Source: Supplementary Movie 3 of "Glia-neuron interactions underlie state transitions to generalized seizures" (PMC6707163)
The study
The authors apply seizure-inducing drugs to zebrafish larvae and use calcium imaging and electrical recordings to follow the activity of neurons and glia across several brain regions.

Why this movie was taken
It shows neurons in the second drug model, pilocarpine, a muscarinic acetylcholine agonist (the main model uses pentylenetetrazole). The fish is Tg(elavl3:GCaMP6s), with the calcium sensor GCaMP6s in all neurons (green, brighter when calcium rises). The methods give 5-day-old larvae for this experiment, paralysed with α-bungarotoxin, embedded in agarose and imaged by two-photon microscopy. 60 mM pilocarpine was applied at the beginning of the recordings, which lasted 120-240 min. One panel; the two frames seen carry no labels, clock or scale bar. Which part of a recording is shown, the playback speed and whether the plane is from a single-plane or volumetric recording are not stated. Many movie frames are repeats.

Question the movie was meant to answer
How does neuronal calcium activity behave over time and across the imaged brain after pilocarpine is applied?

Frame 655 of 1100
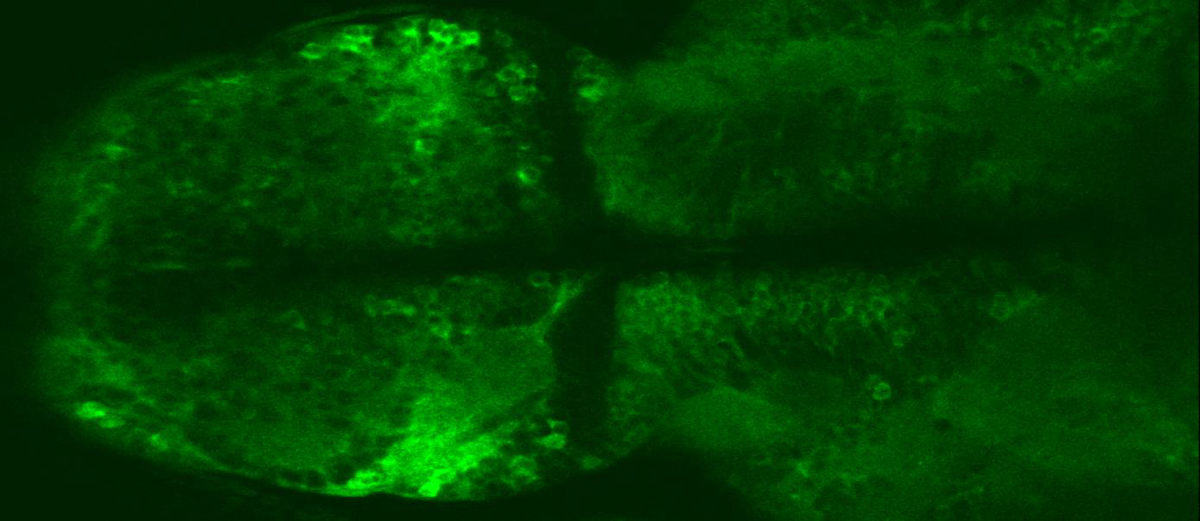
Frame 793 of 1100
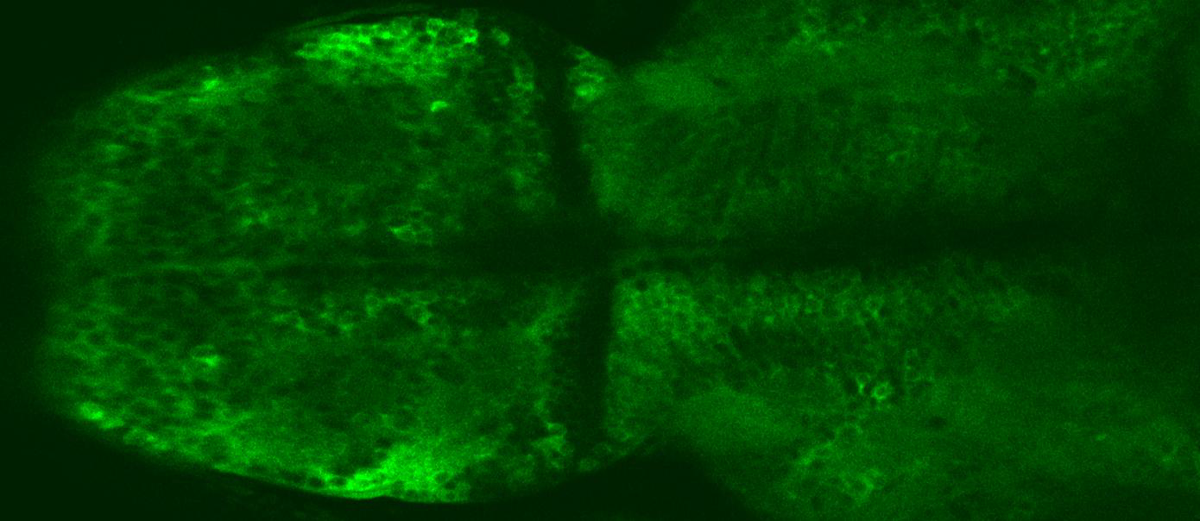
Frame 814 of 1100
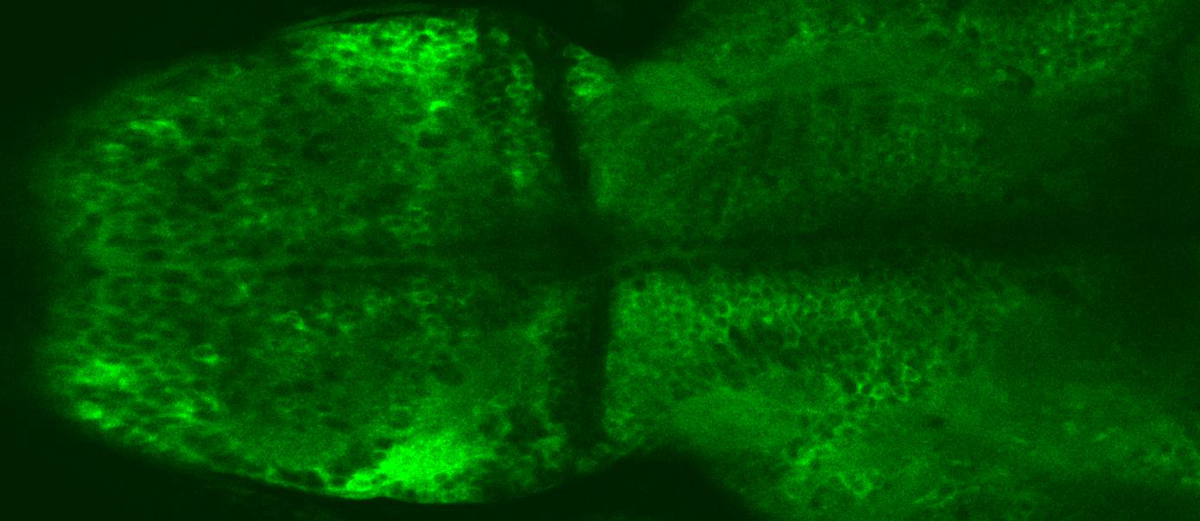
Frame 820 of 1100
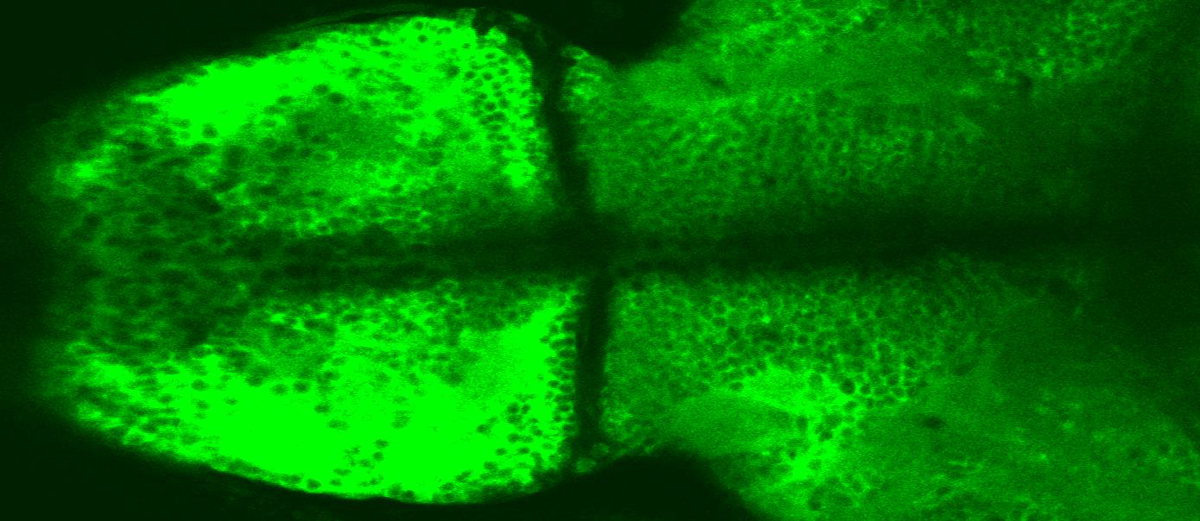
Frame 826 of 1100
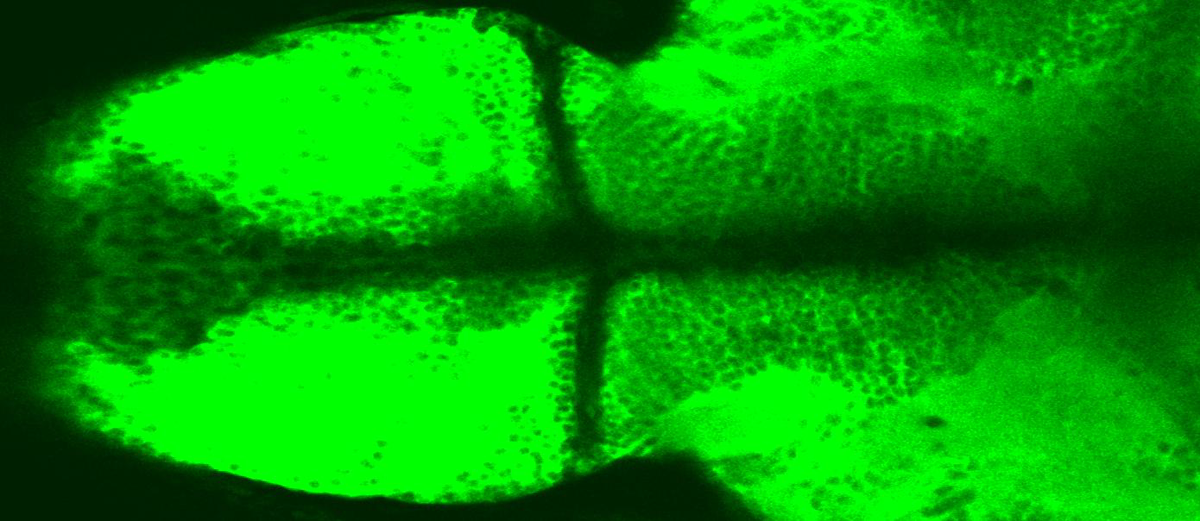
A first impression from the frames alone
Two different routes into a generalised event in one fish: growing bursts first, a smooth climb second. Seen: the first event (815-827) follows at least eight separate bilateral rear bursts (655-801) that mostly grow and drain between peaks. The second (1027-1031) follows a continuous climb from about 960 in rear, inner and marginal telencephalon, with no comparable bursts. Inference: the first looks like repeated failed ignitions that finally escape, the second like a network released from post-event braking while drive persists. The threshold may therefore be approached in two ways, and counting pre-event bursts would not predict both.

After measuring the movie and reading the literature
Second seizure builds without large two-sided bursts
In one drug-treated zebrafish larva the first brain-wide seizure followed ten bursts locked across both sides of the rear forebrain, while the single later seizure followed weaker, poorly locked fluctuations and then a steady climb in the same area.

What this movie cannot settle comes first. It shows one larva and two generalised events, so each approach is seen once. Field potential, faster imaging and other pilocarpine fish are not available, and the one other neuron movie, with PTZ, partly disagrees.

The contrast itself is real in this fish. From frame 655 the rear lateral telencephalon fires ten bursts in both hemispheres at once, draining between peaks. The sides are locked at r 0.96, and never below 0.91 in any matched window. Before the second event there are none of that size, although half-size bursts would have been found 33 of 33 times; one-fifth-size bursts would mostly have been missed. Instead the region climbs from about 957 to 1027. Rear pixels that never clip climb too, though with a dip near 991.

Three corrections weaken the two-route reading. The climb is not burst-free: one-sided peaks run until about 993. Tectum and lower diencephalon climb slowly before both events, to similar levels. And bursts, climb and the first step of event 1 overlap in space, r 0.64-0.84.

My first reading also needed narrowing. I had called the second approach a distinct, faster rhythm shared by four regions and unlocked between hemispheres. With lags and windows searched, a rhythm of about 6 frames beats baseline in the four-region mean, but so does one of about 8 frames before event 1, and only one region alone clearly exceeds its own baseline. Rear left-right locking is far below that of the burst period, yet only marginally below quiet baseline, and anterior locking did not drop. Some levels before the events differ: telencephalic core is twice as bright before event 2 and the anterior midline is dimmer.

What remains is one vulnerable region approached from two network states: fresh, with large two-sided bursts, and recovering, with weak fluctuations and a climb. Post-event refractoriness is the likely cause, since the rear is quiet at 871-945, but it was not tested. Fused or tonic firing cannot be told apart here.

In the PTZ neuron movie ten bursts precede event 1 and five precede event 2, four of them just before it. Quiet and a forebrain ramp recur; burst-free approach does not.

The source paper does not compare the two approaches in its pilocarpine text or figures; its first-versus-later contrast concerns glia-neuron timing. Post-ictal gaps and two onset styles are known from slices and variable pathways from patients. The new part is small: ten against zero bilateral bursts before two events in one larva.

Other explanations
(1) Two truly different routes to threshold (the reader). For: 10 v. 0 large bursts, not explained by detection power for half-size bursts; core level before the event doubled. Against: same region, slow climb before both, similar rhythm pace; n = 1 each. About 25%.
(2) Undersampling or fusion: bursts became too fast or too small to see after about 1000. For: period near 6 frames with only 3 decoded samples, fading as the level rises; 20%-size bursts are undetectable after 1011. Against: nothing decisive; only faster imaging could tell. About 20%.
(3) Clipping, drift or focus. For: clipping at the end, drift along the body axis. Against: unclipped rear pixels climb too. About 3%.
(4) Rising drug dose alone. Does not explain the silence at 871-945, but drug time and event order cannot be separated here. About 2%.

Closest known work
Nearest opened: PMC6778598 (passages), mouse slices: preictal bursts, post-ictal delay before interictal discharges resume (106 s and 25 s in two models), and low-voltage-fast or hypersynchronous onset in both models. Same: burst loss after a seizure, two onset styles. Differs: slice, electrical; no first v. second approach in passages read.
PMC7245106 (passages): over 500 human focal seizures, pathways vary within every patient; distinct preictal signatures are suggested. Differs: ictal networks, no cellular imaging.
PMC6424556 (passages): PTZ zebrafish, recurrent events starting in telencephalon. Differs: no first v. later comparison in passages read.
PMC11333333 (one passage): pilocarpine larvae, growing ictal and interictal field potentials. Differs: no imaging of approach found.
PMC9280328, PMC9377802: not opened, openings of abstracts only.
Left as new: the 10 v. 0 contrast in bilateral forebrain bursts before two successive events in one pilocarpine larva.

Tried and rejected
Repeats, drift, background. Hidden bilateral bursts of half size or more. Clipping as the source of the climb. My first claim of a distinct rhythm shared by four regions before event 2 only: withdrawn, since a window- and lag-searched test finds a similar one before event 1 and only one region clearly above its own baseline. My first claim of lost hemispheric locking: narrowed to lost relative to the pre-event-1 bursts. Travel direction between anterior and rear: mostly inside the null. Clock from Supplementary Fig. 4B: single event in the raster, not usable.

